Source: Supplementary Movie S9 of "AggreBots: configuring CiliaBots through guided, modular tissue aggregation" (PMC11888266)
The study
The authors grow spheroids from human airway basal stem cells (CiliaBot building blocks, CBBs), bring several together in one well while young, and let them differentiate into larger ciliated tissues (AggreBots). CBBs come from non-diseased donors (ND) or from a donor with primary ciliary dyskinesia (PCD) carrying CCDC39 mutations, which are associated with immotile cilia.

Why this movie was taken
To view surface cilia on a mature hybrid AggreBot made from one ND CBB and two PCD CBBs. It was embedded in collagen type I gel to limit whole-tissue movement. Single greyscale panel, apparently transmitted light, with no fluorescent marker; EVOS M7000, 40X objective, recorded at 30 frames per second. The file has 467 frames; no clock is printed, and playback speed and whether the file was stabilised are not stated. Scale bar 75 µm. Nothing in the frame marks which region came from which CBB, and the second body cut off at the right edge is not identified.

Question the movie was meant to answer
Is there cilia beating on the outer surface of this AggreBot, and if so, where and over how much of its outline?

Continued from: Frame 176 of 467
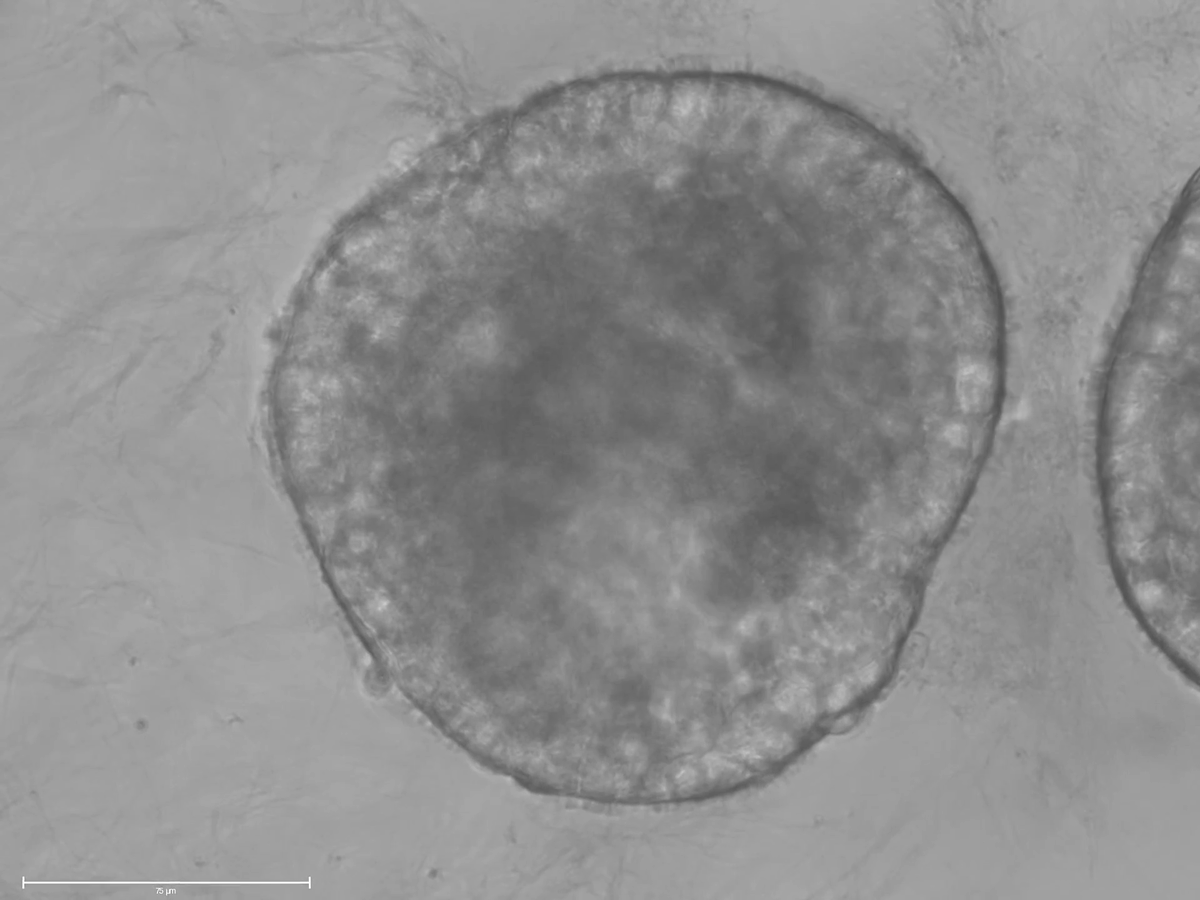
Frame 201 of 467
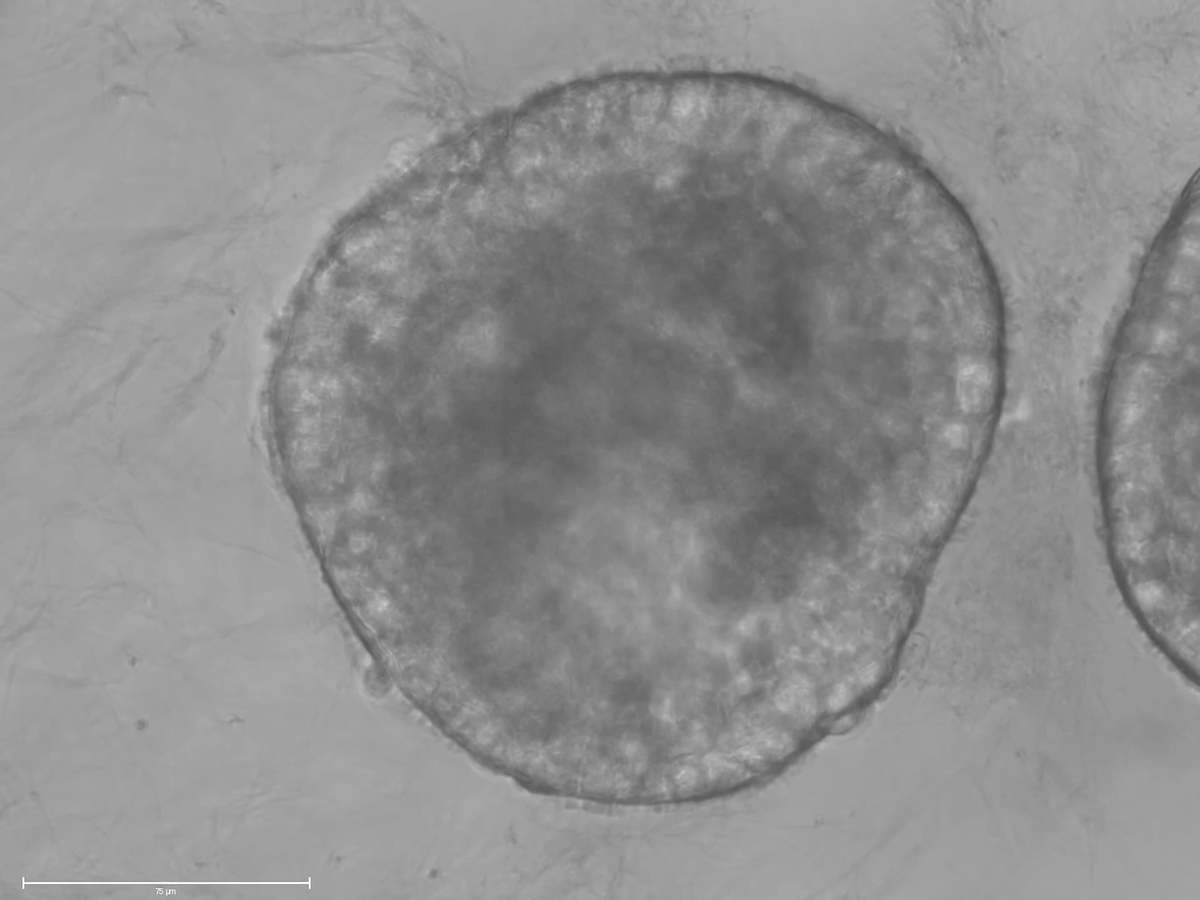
Cilia continue through about three more beats in this 0.8 s, timed at 30 frames per second, with no sign of stopping. The shoulder tuft goes between dense clumps and looser projections over a cell layer that stays fixed, at about 4 beats per second.

The AggreBot's facing flank shows the same thing at closer range. Two or three groups of projections there gather and stand out darkly at frames 197 and 198, then fade and spread within the next two frames, while the rim behind them does not move. This is a full-sized stroke of flank cilia, probably many axonemes lining up in the plane of view and then parting, and the flank repeats it at about 4 beats per second. The flank is therefore active surface that continues the shoulder's. The neighbour's facing rim beats too. The margins away from the neighbour show no motion, so the edges of the active stretch are unchanged.

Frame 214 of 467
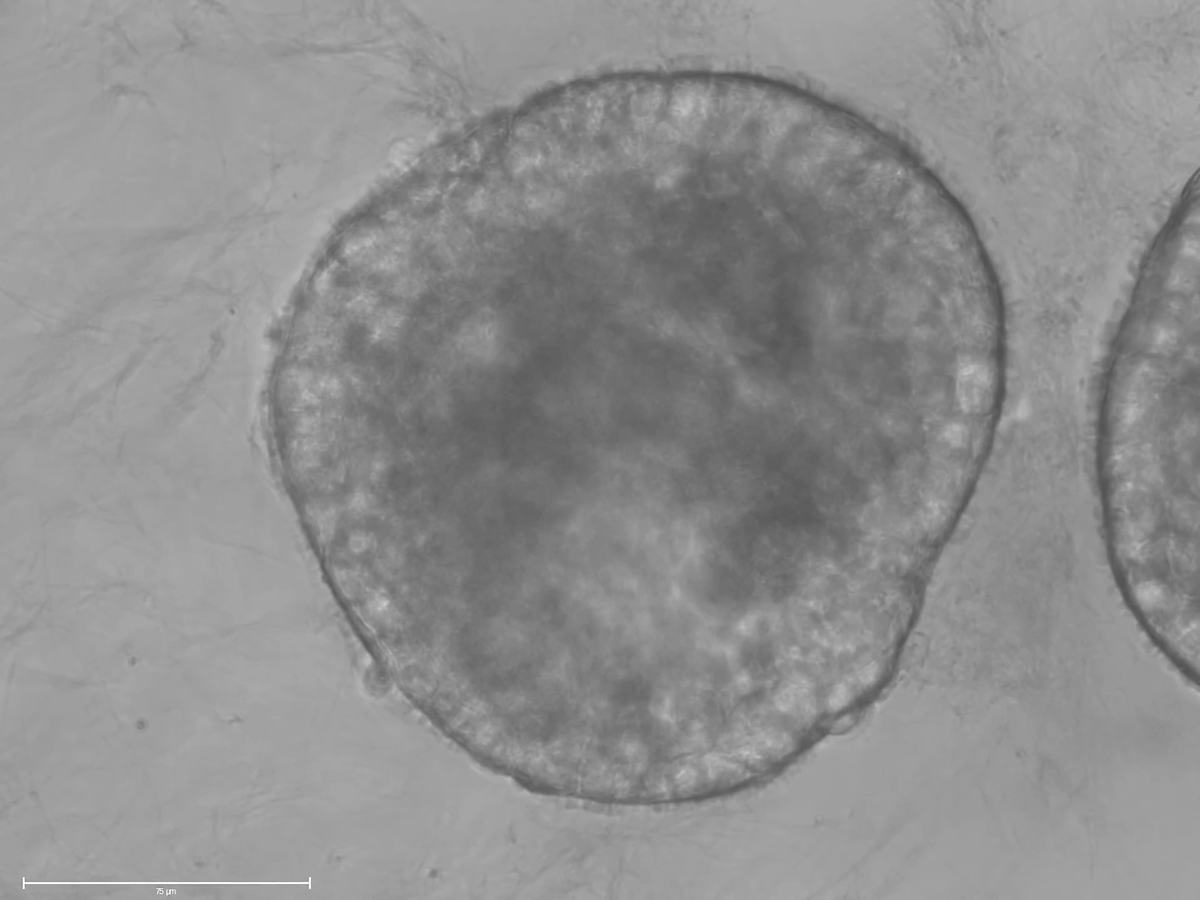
Cilia keep beating through this 0.43 s, a little under two beats at about 4 per second, timed at 30 frames per second. The shoulder tuft starts clumped, loosens and gathers, and by frame 214 lies as a lower, less distinct fringe. Posture changes within single frame steps while the cells beneath hold still, as dynein-driven bending would produce, and a beat lasting about a quarter of a second is long enough to be followed frame by frame.

Cilia on the AggreBot's facing flank change just as much in the same steps, so the stroke seen there near frame 197 was no isolated event. The lowest active patch gathers into a rounded tuft by frame 214. The neighbour's facing fringe also shifts between a toothed and a smoother edge. The margins away from the neighbour remain still, and the active stretch is unchanged; its donor origin is unmarked.

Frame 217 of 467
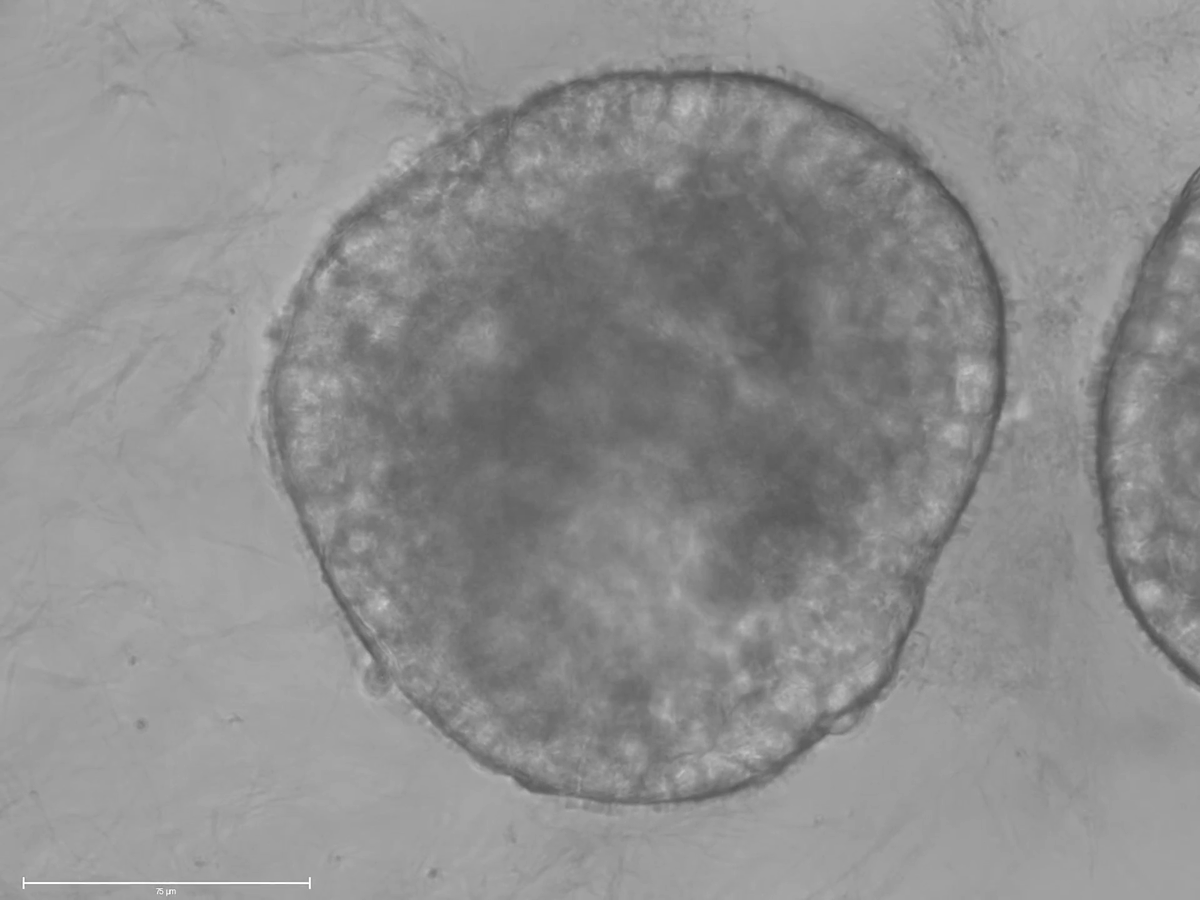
Cilia are caught within less than half a beat, in consecutive frames spanning 0.1 s if playback matches the 30 frames per second recording. The shoulder tuft starts as a low, loose fringe, looks denser one frame later, stands as a softer, more raised clump at frame 216, and is slightly lower and more divided at frame 217. Some of this change occurs within single steps of about 0.03 s while the cells beneath stay fixed, which suits dynein bending many axonemes that overlap in projection; effective and recovery strokes cannot be separated.

At the lower end of the facing flank, cilia held together as a rounded tuft at frame 214 part into two or three separate projections by frame 217, the opening phase of a beat. The rest of the flank and the crown move as well. Just below that patch the rim goes still, and the margins away from the neighbour do not change.

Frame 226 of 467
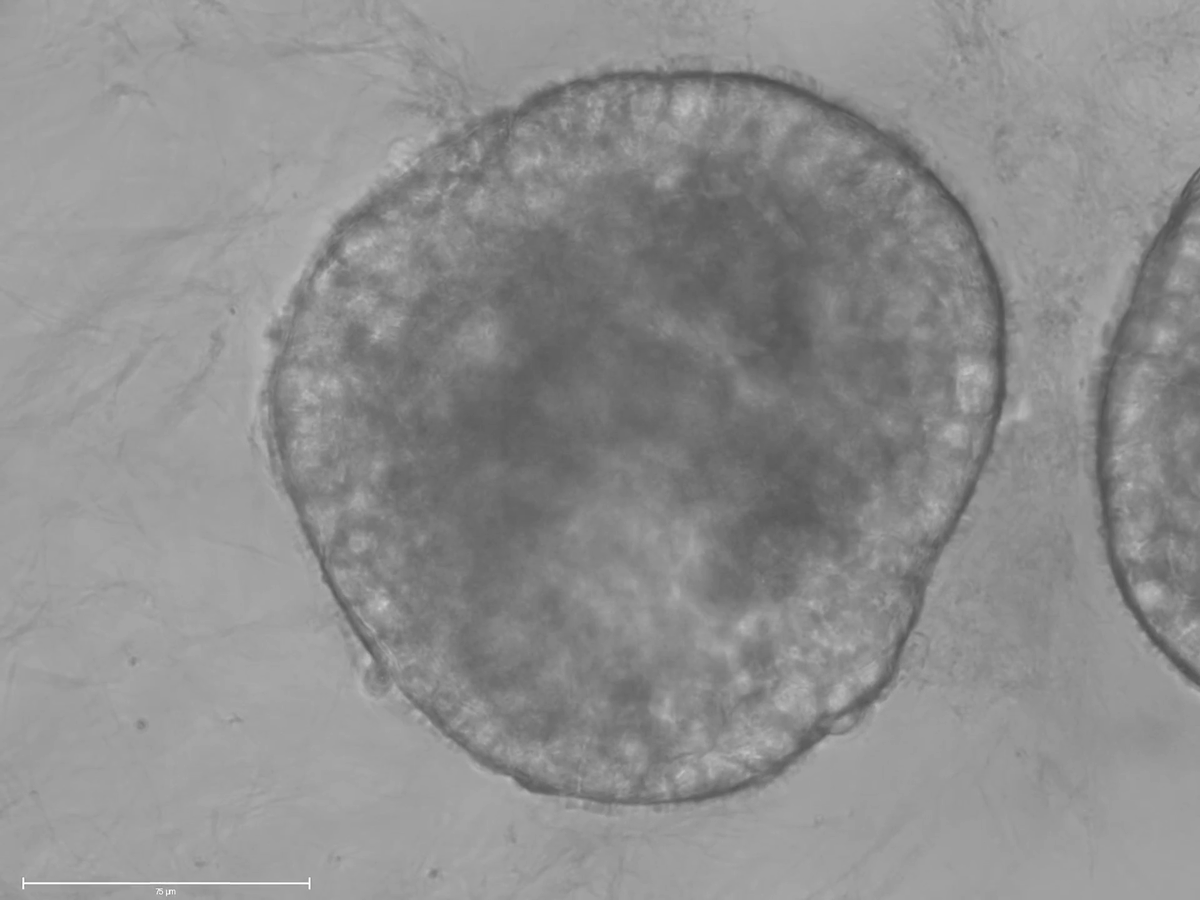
Cilia keep beating through this 0.3 s, a little more than one beat at 30 frames per second. The shoulder tuft goes from a raised, divided clump through more separate projections to a softer, lower fringe by frame 226, over a fixed cell layer. On the AggreBot's facing flank, groups of projections that stand out near frame 218 flatten and then gather again by frame 225, about seven frames later. An interval of roughly a quarter of a second fits the 4 beats per second of this surface.

The neighbouring body gives its clearest single stroke so far: a compact tuft gathers on one stretch of its facing rim from about frame 224 and is prominent at 225 and 226. Its cell border does not move with it, so cilia probably swung together into view there. Both facing surfaces are thus actively beating across the gap, without visible transport of the material between them. The AggreBot's margins away from the neighbour stay quiet.

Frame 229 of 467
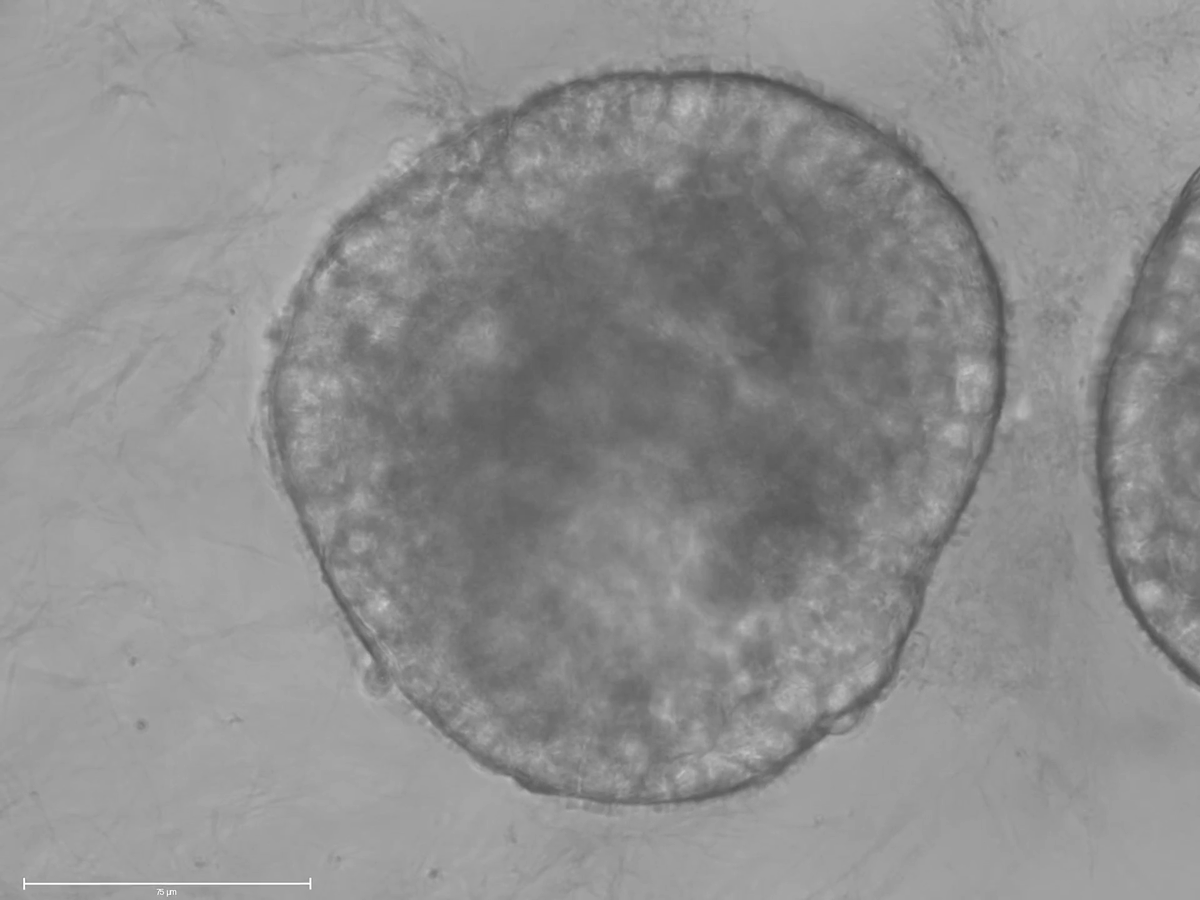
Cilia on the neighbouring body seem to complete a brief excursion. The compact tuft that stood out at frames 225 and 226 is weaker at frame 227 and has merged into a more even fringe by frame 228, while the cell border beneath stays put. Appearing and subsiding within about 0.1 s, at 30 frames per second, fits cilia swinging through part of a beat better than a lasting displacement.

On the AggreBot's shoulder, the low, soft fringe rises into small tufts by frame 227, stays raised, and shows more separate projections at frame 229, again as dynein-driven bending of anchored cilia would. Cilia on the crown and along the facing flank change by a similar amount in the same frames, and the lowest active patch spreads into several projections by frame 229. The margins away from the neighbour do not move, so the active stretch keeps its edges.

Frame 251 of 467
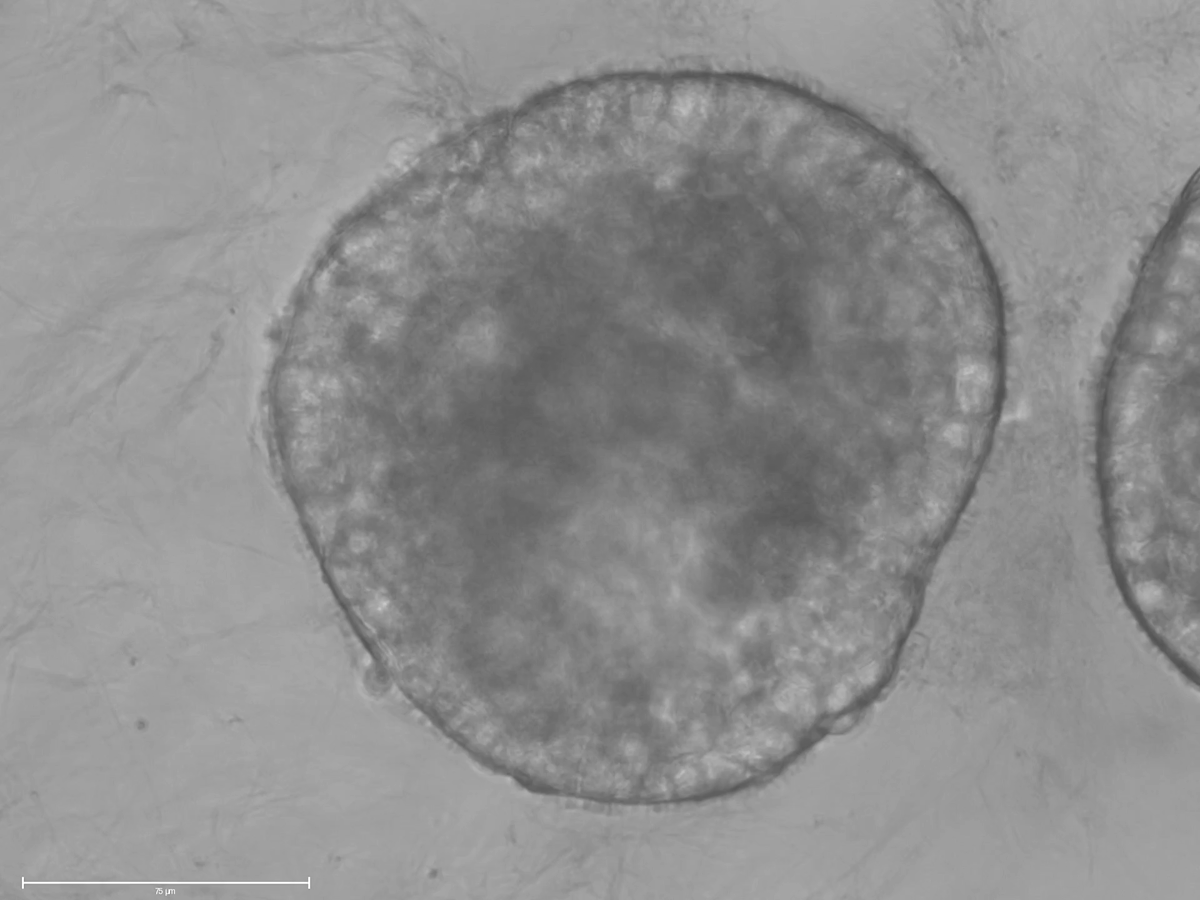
Cilia along the crown, shoulder and facing flank complete about three more beats in this 0.7 s, timed at 30 frames per second, over a cell layer that holds still. The neighbour's fringe is beating too and again shows a compact tuft at frame 251, which supports repeated ciliary swinging there over a single push.

Beside the AggreBot's facing flank, a bright refractile spot lies in or on the gel. The spot itself keeps its place and brightness; only the lighter strip between it and the rim comes and goes, alternately making it look like a spot and a wedge. The cilia beating on that part of the flank can explain this by swinging across the light from the spot, so the spot need not be mucus or fluid that they carry. Its apparent sharpening at frame 251 coincides with a refresh of the whole compressed picture and says little about the tissue. The margins away from the neighbour stay quiet.

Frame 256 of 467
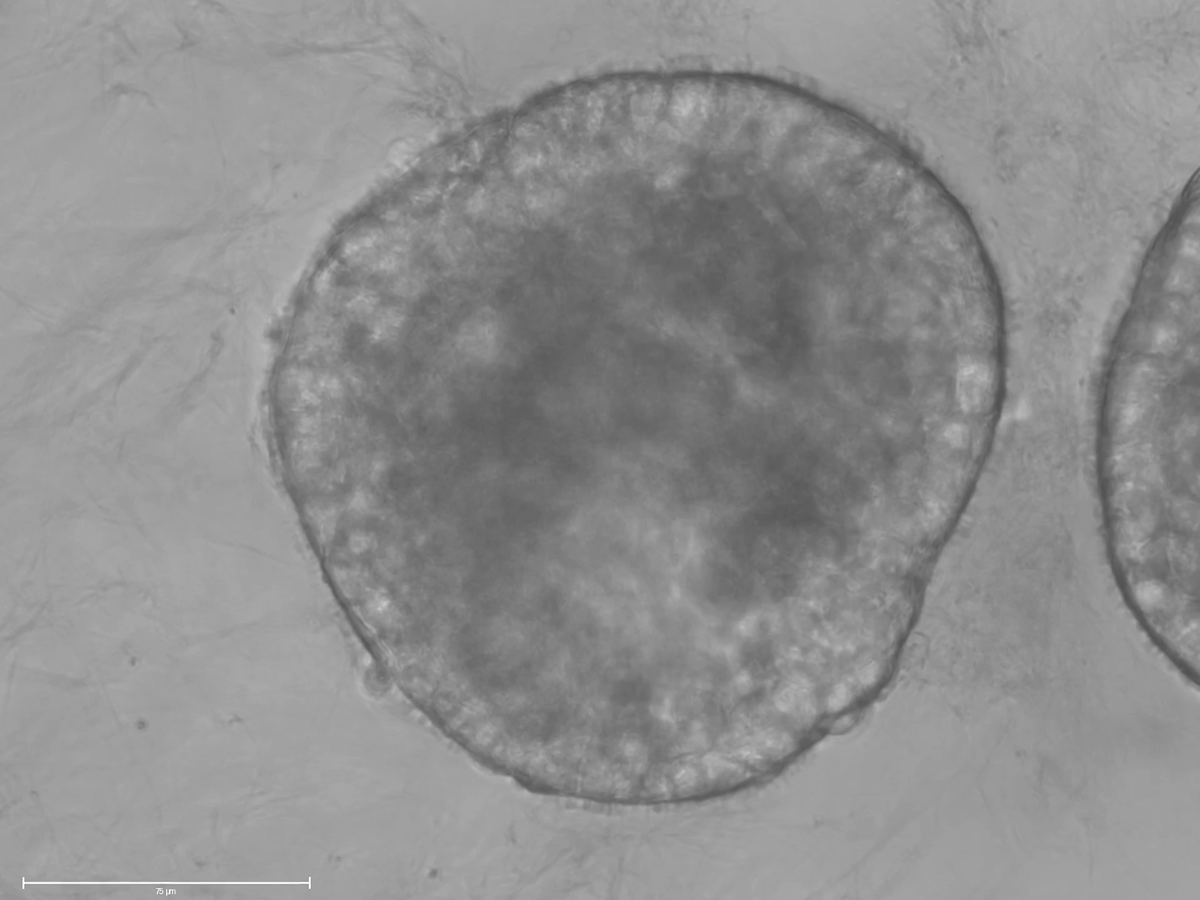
Cilia pass through most of one beat in these consecutive frames, about 0.17 s at 30 frames per second. On the shoulder, the low fringe gathers into a raised clump by frame 253, stands as divided tufts at 254 and 255, then looks softer and lower at 256, over cells that hold still. Rising and subsiding within this time is consistent with a beat of about 4 per second.

The neighbour's compact tuft at frame 251 broadens and blurs over the next two or three frames and seems to stand out again by frame 255, so its cilia keep swinging as well.

The refractile spot beside the AggreBot's facing flank stays fixed while the lighter strip between it and the rim fades around frame 253 and returns. This is the timescale of the flank cilia themselves, which change posture as much as the shoulder's do, so they are the likely cause. The margins away from the neighbour stay quiet.

